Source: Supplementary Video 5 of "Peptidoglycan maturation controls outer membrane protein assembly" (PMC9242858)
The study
The authors use fluorescence microscopy and biochemistry to ask where outer membrane proteins (OMPs) are inserted in the envelope of Gram-negative bacteria, and whether this is related to the peptidoglycan (PG) cell wall beneath. Most of the work is in Escherichia coli; other species are also examined.

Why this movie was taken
It extends the work to Klebsiella pneumoniae. Cells from an overnight culture were labelled before imaging and then grown on M9 agar pads, so the labels mark material present at the time of labelling. Left panel, green, labelled IutA: the OMP IutA, bound by CloDF13-AF488 (a fluorescent receptor-binding domain of cloacin DF13). Right panel, cyan, labelled PG: peptidoglycan carrying the fluorescent D-amino acid HADA. Both panels show the same field. It is a time lapse with about 6 distinct images; the time interval and scale are not given in the available text.

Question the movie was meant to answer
Where are the pre-labelled OMP and the pre-labelled PG found as the bacteria grow, and how do the two distributions compare?

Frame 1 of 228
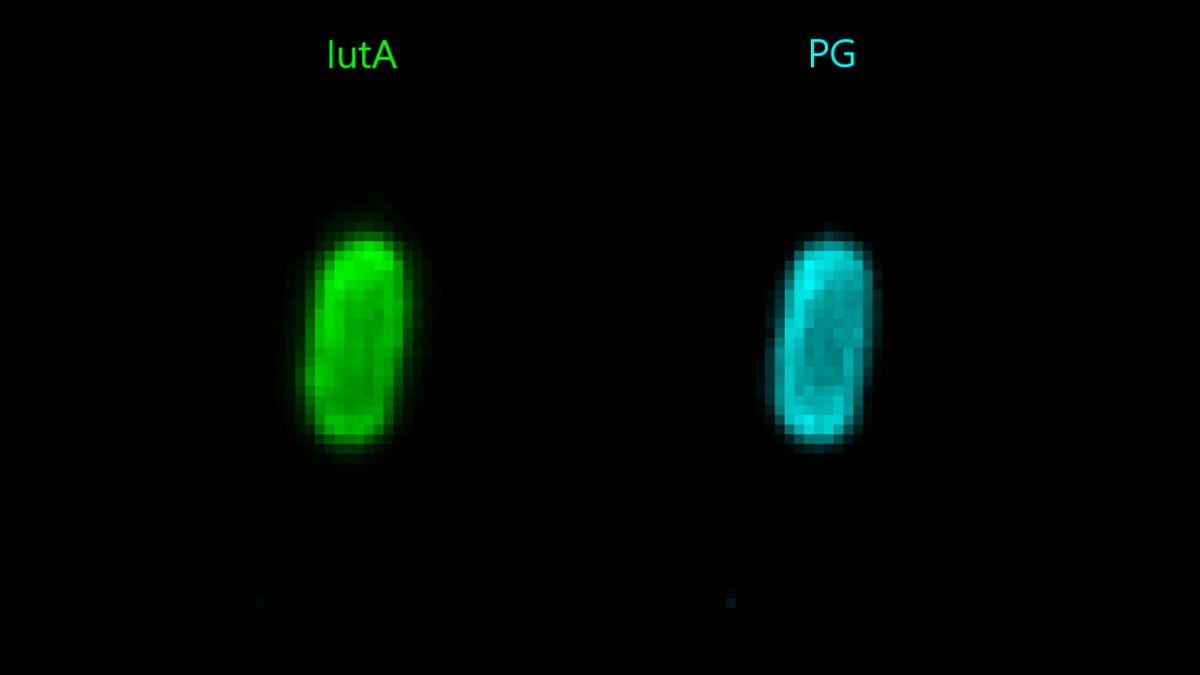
This single short rod of Klebsiella pneumoniae, fresh from an overnight culture, starts the experiment with both envelope layers labelled around almost its whole surface. The outer membrane carries IutA, the aerobactin siderophore receptor, tagged from outside by CloDF13-AF488. Beneath it, the peptidoglycan mesh holds HADA, which in other bacteria is exchanged into stem peptides by transpeptidases. To grow, the cell must enlarge both layers together: in E. coli, new wall goes into the side wall and then the septum while the poles stay nearly inert, and the BAM complex folds new OMPs into a membrane where they barely diffuse.

Because the labels mark only old material, growth acts as a pulse-chase: dim regions will report new, unlabelled envelope, or dispersal if the old molecules move. If OMP and PG insertion are coupled, the two should dim in the same places.

For now, both signals outline the cell more strongly than its centre, as expected for a labelled shell seen in projection. IutA is somewhat richer at one pole and along one flank, and PG is strong at both poles and along that same flank. Neither layer has a dark band or a septum at mid-cell, so the cell has probably not yet begun substantial growth.

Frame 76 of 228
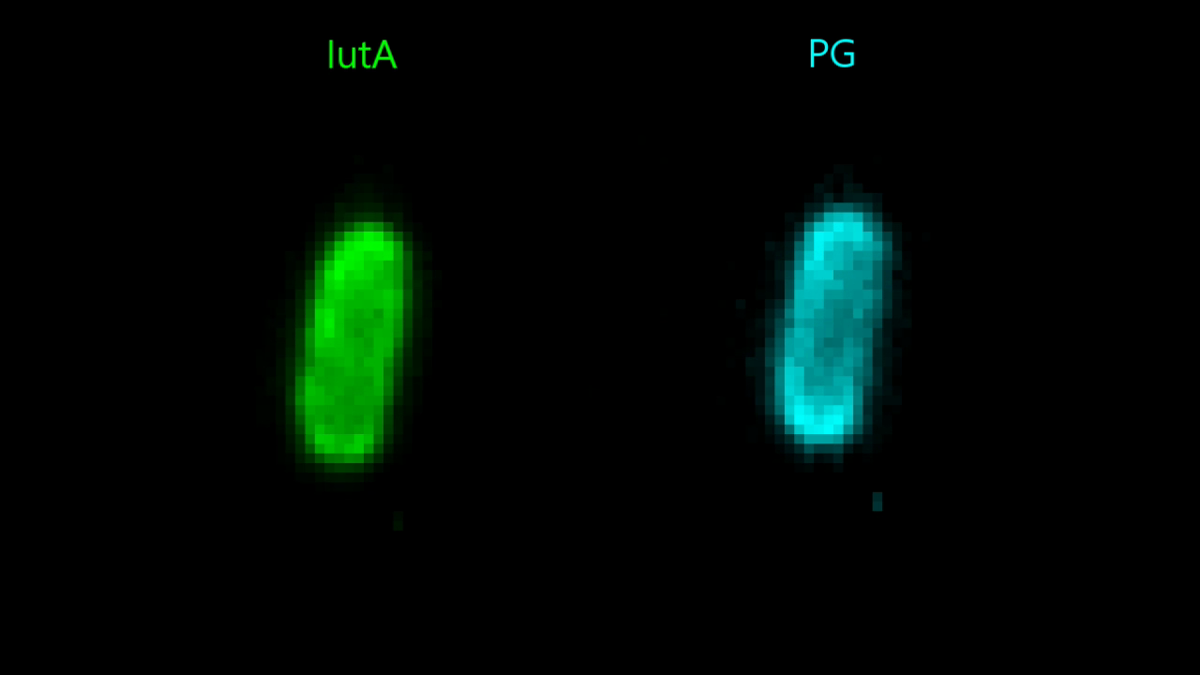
The cell has left its overnight standstill and is elongating, with a length gain of roughly a sixth to a fifth, little change in width and no constriction. It is therefore adding envelope along its cylinder and not yet building a septum.

The old PG now separates into two strong polar caps and a weaker side wall: one cap, 1.3 times as bright as mid-cell at the start, is now 1.6 times as bright, and the other has risen less. The flank that was continuously labelled has faded around mid-cell, as expected if elongation enzymes are inserting unlabelled strands among the HADA-bearing ones while the poles stay nearly inert. The fading is gradual, with no sharp band, which suggests that insertion is spread along the side wall; in E. coli, wall landmarks likewise show uniform expansion of the cylinder between inert caps (PMC8042023).

Old IutA has hardly changed its pattern. It still covers the whole cell with the same slope from the richer pole to the poorer one, and neither pole has gained on the middle. The cell must have added outer membrane to grow this much, so new membrane is probably entering broadly enough, or old IutA is spreading enough, to leave no visible bias yet. PG therefore reports growth first, and coupling cannot be judged from IutA here. The faint halo around the PG suggests display rescaling, so the relative pattern is safer to read than absolute brightness.

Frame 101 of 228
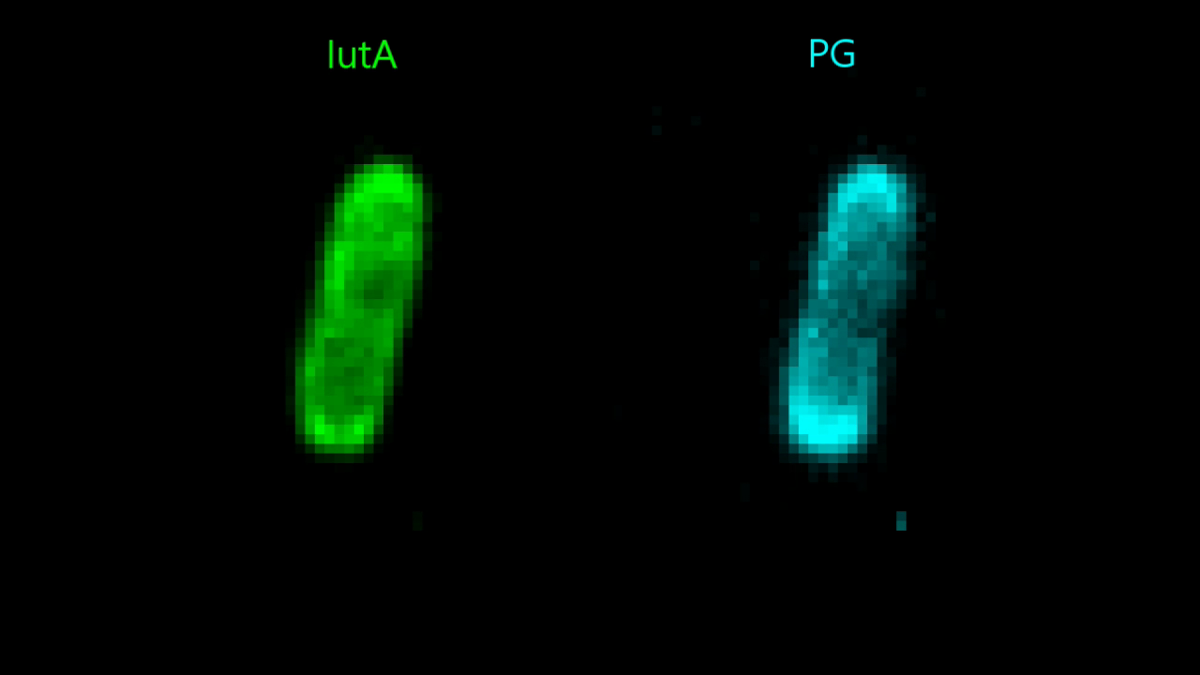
The cell keeps elongating, gaining roughly another fifth in length at nearly constant width, and its old envelope is being diluted mainly along the cylinder. Old PG remains concentrated in both polar caps, now more than twice as bright as mid-cell, while the middle thins further, most strongly along one flank. This fits side-wall synthases spreading unlabelled strands through the mesh. The gain is similar to that of the previous step, and the real intervals are unknown, so no change in growth rate can be read.

Old IutA now becomes polar for the first time: both poles stand out, by about 1.3 and 1.5 times over the middle, and dim patches have opened along the cell body. One patch near mid-cell lies over PG-poor wall, so new outer membrane is probably entering where the wall is growing. Free diffusion should tend to even out these patches, so old IutA is probably confined, as labelled OMPs are in E. coli, where they do not recover after bleaching (PMC11912417). The patchiness could mean that insertion is locally clustered, perhaps at BAM sites, or that groups of old OMPs move apart together as membrane is added between them.

The match is incomplete: IutA keeps more side-wall signal than PG. PG turnover could remove extra HADA there, or OMP insertion may be less restricted. Neither layer shows a clear septum.

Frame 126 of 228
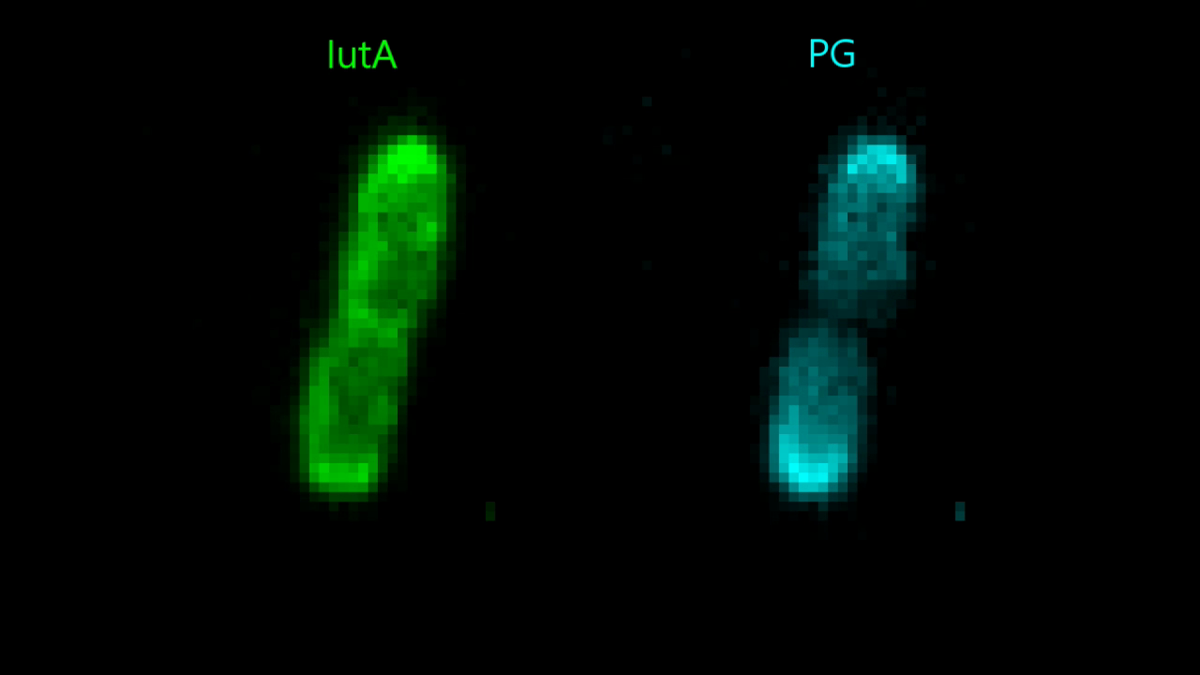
The cell has switched from side-wall elongation alone to division as well. Old PG is nearly gone from a narrow band at mid-cell, and the outline narrows and bends slightly there. The divisome is probably building septal wall from unlabelled precursors; in E. coli, FtsZ guides the synthases FtsW and FtsI, while amidases split the septum. The cell has also lengthened by roughly a quarter. In each half, HADA grades from a bright old pole to a dim side wall and is faintest at the division site, leaving the caps at least three times as bright as mid-cell, so the caps remain nearly inert.

Old IutA keeps its polar caps, one much stronger than the other, and thins further along the body in patches, but does not share the sharp mid-cell gap. A modest bridge of IutA lies across the PG-poor site. This is not what E. coli would predict, because there the septum is the main site of OMP insertion (PMC11912417) and should be poor in old OMP. Septal PG may be forming before much new outer membrane enters, with old membrane drawn over the constriction; overlapping folds could also add signal. Coupling therefore looks regional here, not exact at the septum.

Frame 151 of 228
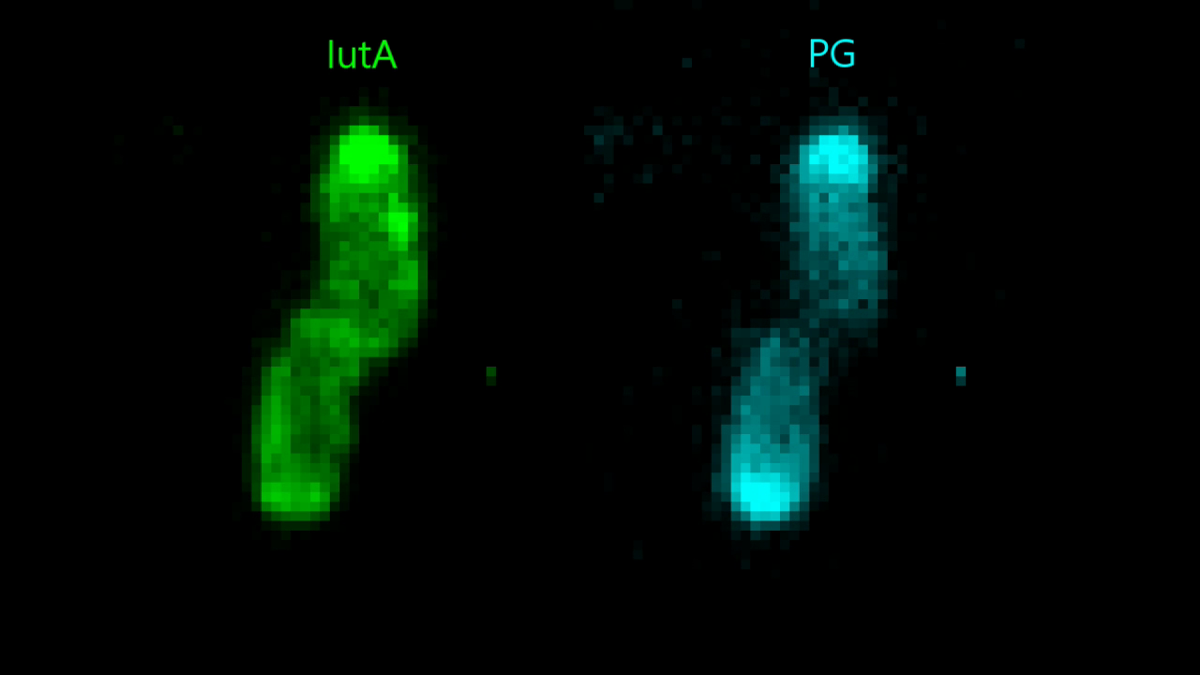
The dividing cell is becoming two daughters that elongate separately, and their axes have shifted sideways and kinked at the septum. End-to-end length has grown by about a tenth, more along the bend. Friction with the pad probably makes the growing halves buckle at the weak junction; E. coli daughters on agar slide alongside each other because they stick to the substrate (PMC2818839). Continuous IutA there means separation cannot be called.

PG stays faint across the junction and into the adjoining ends, so the forming poles are built mostly from new wall. Each daughter inherits one HADA-rich old pole and one HADA-poor new pole.

Old IutA is clearly concentrated at only one old pole; the other is barely brighter than its own flank or the bridge, although its PG cap is as strong as ever. In the IutA-rich daughter both labels are now weaker along the same flank near the junction, which supports regional coupling. On the opposite flank an IutA patch, only a faint spot before, now stands out at nearly twice the brightness of the facing flank, with no matching PG spot. Labelled IutA cannot be replenished, so this means gathering of old protein, a fold, or a slight roll of the cell that brings the patch into view. The IutA bridge remains too, perhaps retained old membrane or two new poles overlapping in projection.

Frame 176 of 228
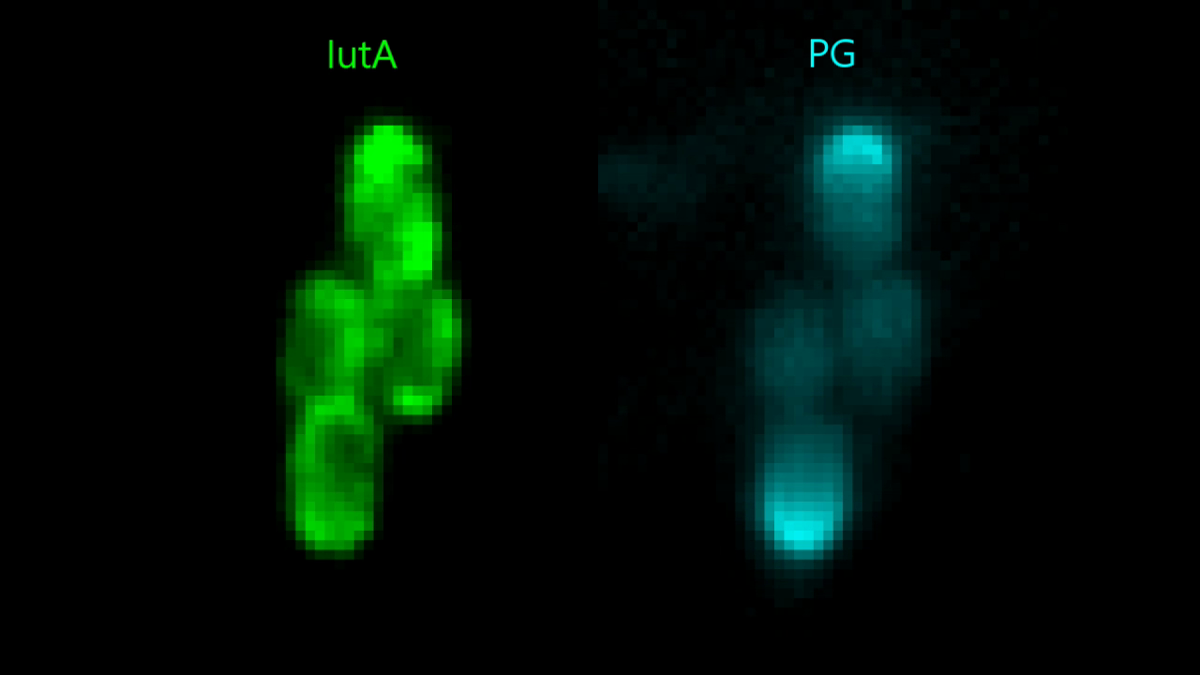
The first division has probably finished, and both daughters are already dividing again. Their new poles have slid past each other and now lie side by side as separately outlined ends. Each daughter has lengthened by roughly 30% and is pinched near its own middle, giving four compartments, though separation at these second septa cannot be called.

Old PG now ranks the compartments by ancestry: the two outer ones keep a bright old cap grading toward the new constriction, while the two inner ones, built largely from newer wall, are uniformly faint. This is the expected result of inert poles and repeated unlabelled insertion along the side wall and septum. The PG image is softer here, so its fine pattern at the new constrictions cannot be read.

Old IutA no longer follows this ranking. It is strong at one old pole, but the other old pole, still rich in PG, is no brighter than flanks and new poles of the inner compartments or the IutA band crossing its own daughter's second constriction. A PG-poor new pole even carries a bright IutA spot. The earlier bridge therefore probably included retained old membrane, now shared between new poles, and the same may be happening at the second septum. The bright flank patch now lies farther from its old pole, beside the new constriction, as if carried by growing envelope between them. IutA's polar bias is clearly looser than that of PG.

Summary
This *Klebsiella* cell grows by enlarging its wall and outer membrane together, and labels on pre-existing material show where new envelope dilutes the old. The interval is not given, so times are frame numbers. At frame 1, IutA and HADA-labelled PG cover nearly the whole rod. By frame 76 the cell is about a sixth to a fifth longer at almost constant width and old PG has thinned along the side wall, as expected if synthases insert unlabelled strands there while the poles stay nearly inert; the IutA pattern has not yet changed. Old IutA turns polar and patchy at frame 101. At frame 126 a PG-poor band marks a constricting mid-cell, probably built by the divisome. By frame 151 the two halves kink at the junction, and by frame 176 the first daughters appear separate and are constricting again, with total cell length roughly 2.6 times the start, or about 1.4 doublings. Old PG then marks the two original poles, while old IutA is strong at only one of them and also persists on flanks, at new poles and across a second constriction. Insertion itself was inferred, not seen.

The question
Old PG is retained at both original poles as the bacteria grow and thins over the newer body. Old IutA shows the same arrangement later, more weakly and for a limited time, so the distributions agree broadly but not in detail. This fits OMP insertion that is favoured where PG is new and disfavoured over old polar PG. The movie answers partly. PG polarity is visible from frame 76 and strong at frames 126–176, with caps at least three times as bright as the division site at frame 126. IutA stands out at both poles at frames 101–126, by about 1.2 to 1.6 times over mid-cell, but at frames 151–176 clearly at one pole only. IutA also crosses the PG-poor septum at frame 126. In *E. coli*, old OmpF is almost entirely polar after one doubling (PMC11912417), so IutA in this cell partitions less cleanly. One lineage, a changing and partly saturated display scale, a softer PG image at frame 176 and no label for new OMPs mean that the movie supports a spatial link but cannot show that PG controls insertion.

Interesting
1. A flank patch of IutA, faint at frame 126 and bright at frames 151–176, has no matching PG spot and ends about a third farther from its old pole, while the daughter lengthens by about half. It could be a stable OMP cluster carried by growing envelope, and its brightening could come from gathering, a fold, cell rolling or rescaling. I am moderately confident that it is one patch. Three-dimensional imaging would test folding and rolling; photobleaching recovery or single-molecule tracking would test its mobility.

2. IutA remains at the first septum, lines new poles and crosses a second constriction while old PG is faint there. The cell may pull old membrane over new septal wall, perhaps with help from Tol-Pal, which coordinates outer membrane constriction in *E. coli* (PMC7066135), or folded membrane may only look brighter. Confidence is moderate for retention and low for mechanism. Two-colour pulse labelling of old and new IutA, a lipid dye for membrane area and *tol* mutants would separate these.

3. The original poles differ: one is about a quarter richer in IutA from frame 1 and passes this to its lineage, while PG does not share the bias. Sister cells might differ in aerobactin uptake or cloacin sensitivity. Confidence is low from one cell; lineage measurements with uptake or killing assays would test it.

